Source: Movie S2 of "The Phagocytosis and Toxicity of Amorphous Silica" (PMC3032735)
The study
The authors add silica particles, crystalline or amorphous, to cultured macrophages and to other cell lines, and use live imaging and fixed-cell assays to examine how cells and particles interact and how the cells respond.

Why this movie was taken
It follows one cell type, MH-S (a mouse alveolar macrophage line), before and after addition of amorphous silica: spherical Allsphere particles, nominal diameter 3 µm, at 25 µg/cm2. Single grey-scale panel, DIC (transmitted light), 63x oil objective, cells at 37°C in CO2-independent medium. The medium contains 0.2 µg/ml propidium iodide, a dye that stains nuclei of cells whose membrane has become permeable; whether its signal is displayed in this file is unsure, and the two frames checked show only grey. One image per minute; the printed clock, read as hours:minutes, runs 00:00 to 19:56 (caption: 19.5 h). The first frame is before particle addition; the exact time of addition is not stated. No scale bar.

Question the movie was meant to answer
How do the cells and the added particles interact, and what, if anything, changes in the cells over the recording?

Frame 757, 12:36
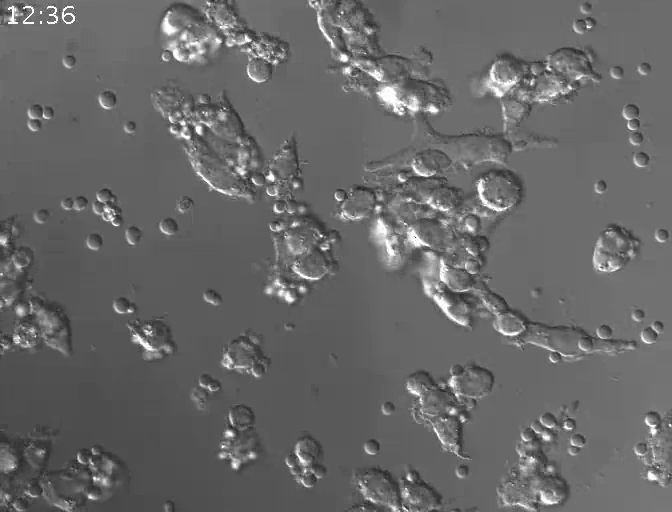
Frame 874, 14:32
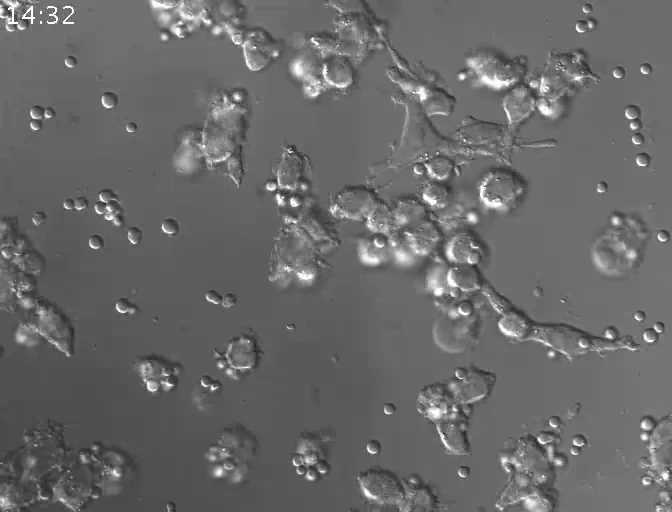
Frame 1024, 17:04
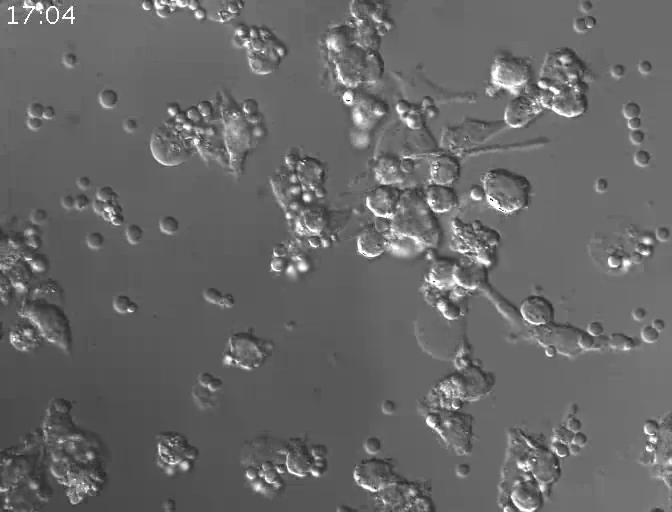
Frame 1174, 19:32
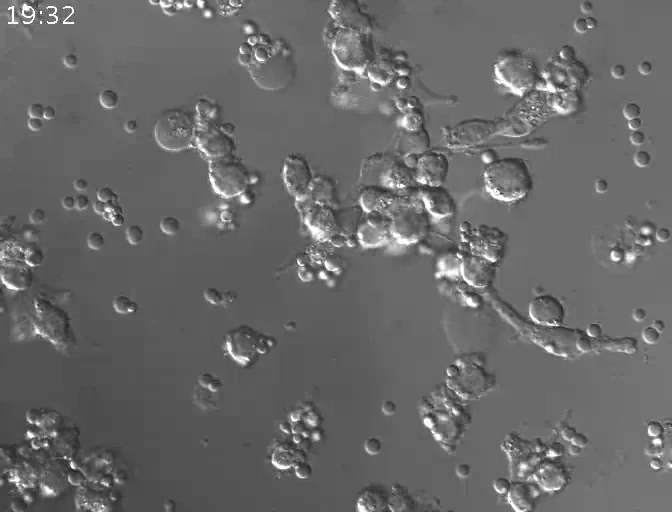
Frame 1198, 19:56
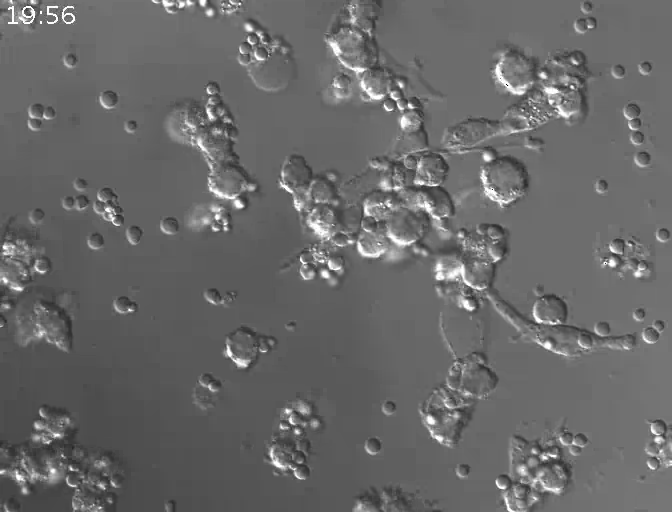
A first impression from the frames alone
Ballooning is slow and sacs persist, with spheres bunched at one pole. Seen: pale swellings grow over tens of minutes to hours and remain outlined for hours. The sac below the core lasts from about 14:04 to 19:56, and the ball on the upper-left group lasts from about 15:24 to about 19:44. In several cells the spheres crowd one pole and the rest looks nearly empty. Known: swelling and rupture in pyroptosis are usually much faster, within minutes. Inference: the membrane may detach from the cortex and remain sealed or mechanically supported, so these may be persistent giant blebs or slow oncotic death rather than prompt lysis. Silica held by residual cytoskeleton would explain the polar heap.

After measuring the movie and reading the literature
Silica-laden macrophages balloon and leave fading sacs
In one movie, four bead-loaded macrophages each pushed out a pale balloon, mostly within about 10 to 30 minutes, and two of the four sacs stayed outlined for about four to six hours, but whether the sacs were sealed or leaking could not be tested.

The movie cannot show when, or whether, these particular cells became permeable: its three colour channels are identical, so no propidium iodide is visible, and no inhibitor or cytosolic marker was used. Cause and sealing are therefore untested.

What is seen is real. Of the reader's five sites, three are clear pale sacs, one is partial and one is unconfirmed; an earlier cell makes four clear sacs. All four expand over roughly 10-30 minutes in a first or main phase. The sac below the core moves its edge 14 pixels in about 20 minutes; the early cell 9 pixels in 30; the upper-chain cell 7 pixels in 18, after a bulge that was nearly stable for 90 minutes. The right cell blebs within about 10 minutes and then spreads slowly for over an hour and a half. So the reader's "tens of minutes to hours" is fair for onset and, in one or two cells, for later growth.

Persistence is less general. The sac below the core is outlined for about 5.9 hours and the right cell's disc for about 4.8, although the latter is gone by the end. The other two could be followed for little more than an hour. The upper-left ball lasts about five hours but is refractive and granular. Beads sit at one pole in all four clear cells by eye, without a chance test.

Rim contrast falls by more than half overall in three of three tracked sacs. Against a simple leak, it rebounds in two of them: from about 10 to 20 late in the sac below the core, and from 34 to 50 in the upper-chain bulge before it expands. Later outward steps of the sac below the core may also be movement. Compression and focus therefore share the blame, and a sealed bleb is not excluded.

Lytic ballooning remains the best reading. The authors report about 60% propidium-positive nuclei at the end of this movie, and caspase-3 cleavage and lysosomal leakage in this system. Sampled COS7 frames show no such sacs, but that is a different cell type, and the early macrophage movie is too short. The parts of the paper read, and the figures viewed, plot death and not ballooning.

Macrophage swelling separable from lysis, caspase-3-linked ballooning and persistent balloons without NINJ1 are already known. What is left is a silica example with timings for four cells.

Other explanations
1) Sealed giant bleb detached from the cortex (the reader's idea). For: smooth outlines, one lasting about 5.9 h and able to be stretched between neighbours; an upper-chain bulge near-stable for about 90 min. Against: overall contrast loss in 3 of 3, but dilution, flattening and defocus can also give that, so it is not excluded; about 0.2 as an hours-long sealed state. 2) Defocused intact rounded cell. Against: sharp thin outlines, near-empty interiors and visible onset in the clear cells; may account for part of the upper-left ball and the bottom disc. About 0.05 for the four clear sacs. 3) Compression or focus artefact as the source of the sacs. Against: edges move consistently over many frames in four cells. About 0.05; it certainly distorts contrast timing. 4) Residual cytoskeleton holding the bead heap: untested. A simpler account, also untested, is that beads stay with the attached body and the bleb excludes them. DIC cannot say which beads are inside.

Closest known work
Nearest opened: PMC5682879 (passages), time-lapse of single mouse macrophages in pyroptosis: dye entry, stopped movement and swelling seen as rounded membrane extrusions, separable from lysis. Same: rounded extrusions on macrophages. Differs: RodTox trigger, dyes on the same cells. PMC5216131 (passages): caspase-3 cleavage of DFNA5 and progression from blebbing to ballooning in macrophages. Differs: etoposide or virus, no silica. PMC12547243 (passages): review stating that NINJ1-deficient macrophages keep a persistent ballooned morphology. Same: persistence; NINJ1 status here unknown. PMC3720895 (passages): colloid-osmotic swelling and necrotic blisters 0.5-1 h after electric pulses; other cells and trigger. Abstract openings only: PMC10611922 (pyroptotic corpses retain organelles) and PMC6294780 (events before rupture). PMC8547626 and PMC10556065 (passages): little on morphology. Left as new: only the silica example, with timings for four cells and two sacs outlined for about 4-6 h.

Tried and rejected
Automatic circle fitting locked onto inner arcs and drifted off the right cell; discarded. The free-bead measurement in that call hit wrong positions, so no pixel size was derived. Ray tracking was compared with kymographs and enlarged frames for three sacs; the right cell has only kymographs and frames. Line-integrated contrast was not turned into dry mass because of focus and compression. Abrupt contrast steps were not read as rupture. A PI signal was looked for: R, G and B means are equal in the six sampled frames. My first draft said growth was not slow; that was too strong, because tens of minutes is what the reader wrote and the right cell also spreads slowly. No tool calls remained for a field census or a bead-polarity test.

